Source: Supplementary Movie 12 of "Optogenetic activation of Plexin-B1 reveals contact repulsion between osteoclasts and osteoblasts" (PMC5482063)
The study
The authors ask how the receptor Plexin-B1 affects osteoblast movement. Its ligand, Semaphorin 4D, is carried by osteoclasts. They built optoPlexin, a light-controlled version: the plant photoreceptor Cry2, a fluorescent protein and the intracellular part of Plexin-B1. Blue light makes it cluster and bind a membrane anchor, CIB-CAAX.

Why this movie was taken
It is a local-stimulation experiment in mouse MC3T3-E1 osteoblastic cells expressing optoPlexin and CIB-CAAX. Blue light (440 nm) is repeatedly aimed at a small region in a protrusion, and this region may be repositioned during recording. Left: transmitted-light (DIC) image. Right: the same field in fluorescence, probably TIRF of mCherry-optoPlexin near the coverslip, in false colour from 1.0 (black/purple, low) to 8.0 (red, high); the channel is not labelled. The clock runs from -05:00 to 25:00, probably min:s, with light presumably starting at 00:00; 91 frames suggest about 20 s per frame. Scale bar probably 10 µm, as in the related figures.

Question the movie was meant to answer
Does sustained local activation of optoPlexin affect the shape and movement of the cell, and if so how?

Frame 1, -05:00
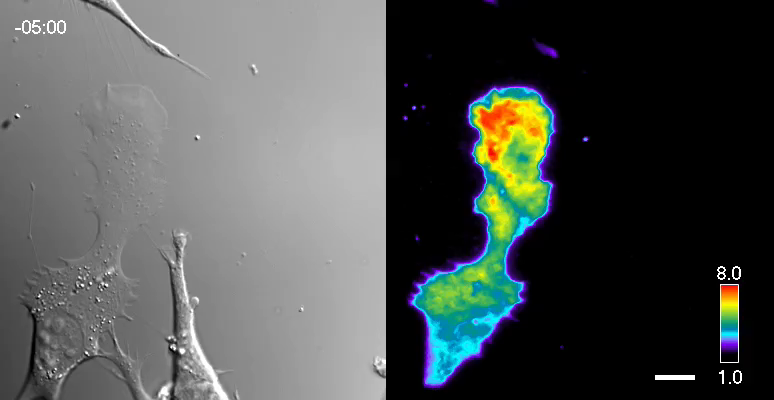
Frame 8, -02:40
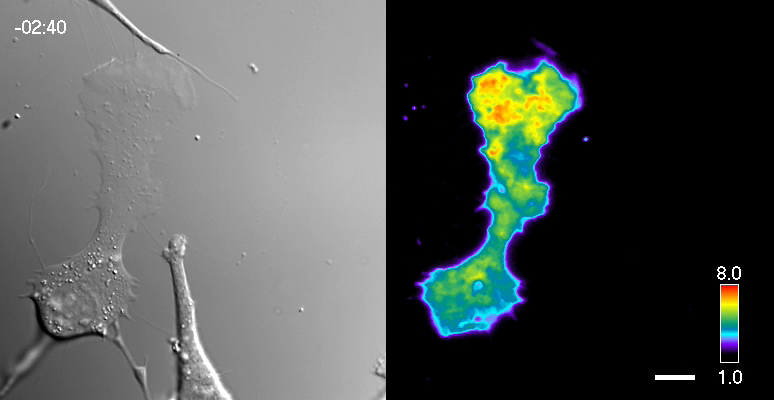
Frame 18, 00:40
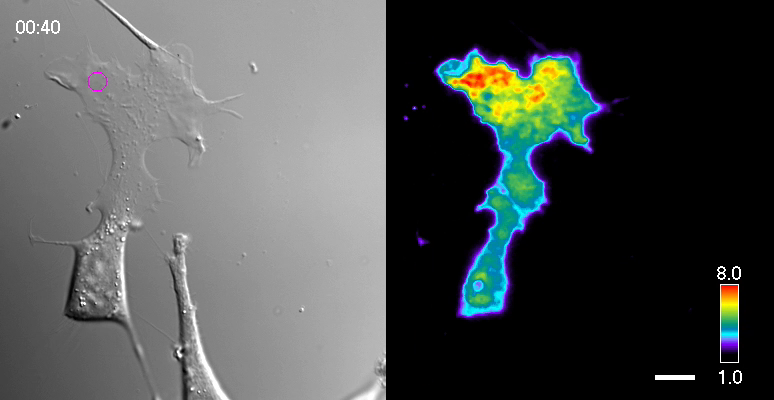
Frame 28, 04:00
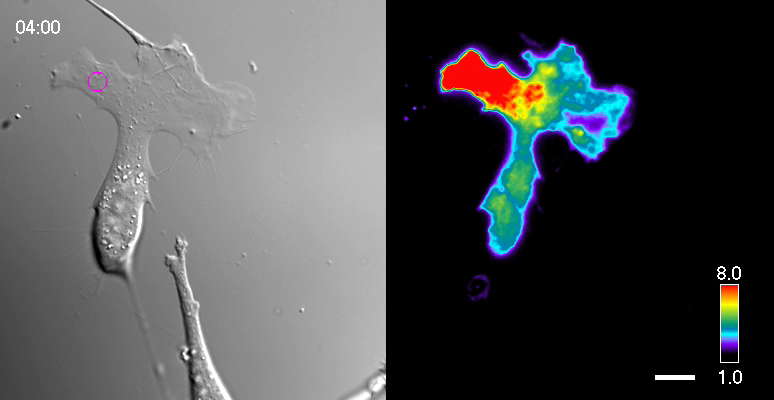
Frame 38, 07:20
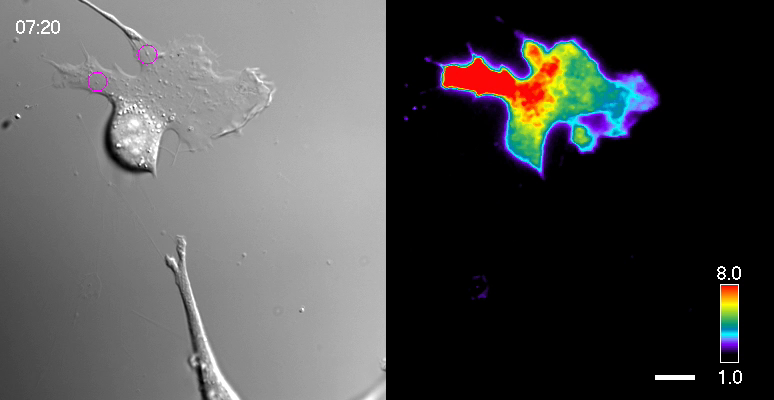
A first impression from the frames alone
One coverslip particle caught by the unlit flank around 00:00 appears to become the last rear anchor (13:00-16:40) and the centre of the shed ring. Seen: a stationary speck lies outside the cell from -05:00 to about -01:00. Around 00:00 a hooked process of the far flank reaches it. From about 02:40 to 07:40 an isolated, signal-rich patch stays fixed within roughly 1-2 µm of that place while the membrane around it is dark. A bright dot remains near it under the body (about 12:00). The tail is then pinned there from about 13:00 until the release near 16:40, and the labelled ring left behind sits at the same place, with a DIC speck near its centre to the end. Inference: the notes treat the far-flank patch, the surviving rear adhesion and the ring as separate, but they look like one long-lived grip on a particle, perhaps a stalled phagocytic cup or a strong adhesion. The position of the tail and the timing of the 16:40 recoil may then depend on this chance anchor, made at the former flank, more than on optoPlexin. The final speck lies about 2 µm from its starting place, so the cell may also have tugged it.

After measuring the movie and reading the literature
Crawling cell leaves membrane collar around dust speck
In one cell, membrane stayed bright around a speck on the glass and a ring of membrane was later left around a speck at that place, but this site let go before a second rear attachment, so it did not by itself time the cell's recoil.

Two tests the strong claim needed went against it or could not be run. The ring site was not the last anchor, and no adhesion marker exists to show that it bore load. Nor can the speck be followed in DIC beneath the granular body in frames 45-62. What remains is one event in one cell.

The speck lies still beside the cell and is already fluorescent before contact, so some of the later bright dot may be its own. A process of the unlit flank reaches it around frames 13-16. It is then carried 2.7 µm towards the cell body by frame 34, against debris drift of at most 0.4 px. Rearward lamellar flow would do this, and uptake need not be invoked. As the flank patch becomes isolated, a fluorescence maximum sits within 1.8 px of the speck in 12 of 13 sampled frames, closer than chance nearby, though the frames are not independent.

After the body passes, a speck re-emerges inside what becomes a 4.5 µm ring. Ring and earlier patch centres are 1.0 µm apart, within their own widths. The first reader's positional test is passed. A fluorescent dot bridges the gap but shifts by 1.5 µm, so particle identity is inferred.

The release order corrects the anchor story. The TIRF margin rests at the ring site from frame 55 to 66 and leaves it by 17:00. A distal fluorescent remnant about 9 µm further back is still there at 17:00 and gone at 17:20, when the larger recoil step is seen. Some recoil does coincide with ring release, and the fluorescent link between the two sites had already broken at 16:40. Two sites letting go in sequence fits best.

Of three rings in this movie, two have a central dot. The one near 02:40 has dot contrast above background, and its halo was there before light; the rear slowed briefly there and then jumped, although the ring itself may have been counted as rear. The third held the rear with no speck above background. In Movie 13, one delPBD-control cell, exposed specks kept no ring. So a particle is neither necessary for a rear hold-up nor sufficient for a ring.

Supplementary Fig. 16 shows this cell with patch and one ring unmarked; Figs 4 and 5 and the passages found do not address them. Membrane wrapping of small features and shedding of adherent membrane are known. The result is a modest single-cell instance and a caution about debris.

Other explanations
1) Different particles or granules before and after the body passed (about 0.2). For: DIC gap f45-62, 1.5 µm dot shift. Against: dot near the site throughout; final speck 2.0 µm from start.
2) Ordinary rear remnant or adhesion, particle coincidental (about 0.25). For: ring 3 has no speck but held the rear; Movie 13 specks kept no ring. Against: 2 of 3 rings are dot-centred; fluorescence maxima track the speck in 12 of 13 frames.
3) Optical or intrinsic signal: own fluorescence of the speck, scattering, or lifted membrane (about 0.2 for the dot; about 0.1 for the ring). For: fluorescent before contact. Against: ring is larger than the speck and remains after the cell leaves; ring 1 outline is visible in DIC.
4) Stalled phagocytic cup (about 0.15, overlaps the main reading). No cup or actin marker; tug equally explained by retrograde flow.
5) optoPlexin-dependent adhesion (about 0.05). Against: ring 1's dark halo was there before light (f4-13). No unlit control cell was opened.

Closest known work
Nearest opened: PMC10567576 (passages): integrin beta5 curved adhesions where membrane wraps ECM-coated nanopillars and fibres. Same: membrane wrapping a small feature, anchoring. Differs: engineered features; no shed collar in the passages read. 
PMC10397319 (passages): integrin foci and migrasomes at retraction fibres. Same: adherent membrane left at the trailing edge. Differs: vesicles on fibres, no particle. 
Left as new: only the single sequence of speck contact, tug, persistent bright patch and shed ring in one cell. 
Not opened, listings only: PMC10431708 (fibroblast membrane tracks), PMC9560619 (frustrated phagocytosis rosettes), PMC6750930 (macrophage membrane particles). From memory, a lead only: phagokinetic tracks; the search did not retrieve such work.

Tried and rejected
Not runnable here: adhesion or actin marker, seeded beads, particle-free controls, following the speck in DIC under the body. 
Came out against: particle as last anchor; speck in every ring (ring 3); repetition in Movie 13. 
Corrected from my first version: I wrote that the rear passed ring 1 with no hold-up; measurement shows slowing at f22-24 and then a jump, ambiguous. 
Rejected artefacts: stage drift (at most 0.4 px) and duplicate frames. Debris doublet near DIC 254,69 as another caught particle: not supported; gone from view after edge contact, later spot matches a process tip. Spurious lower-left registration shifts came from cell content. Colour decoding is approximate: used for maxima and outlines only.

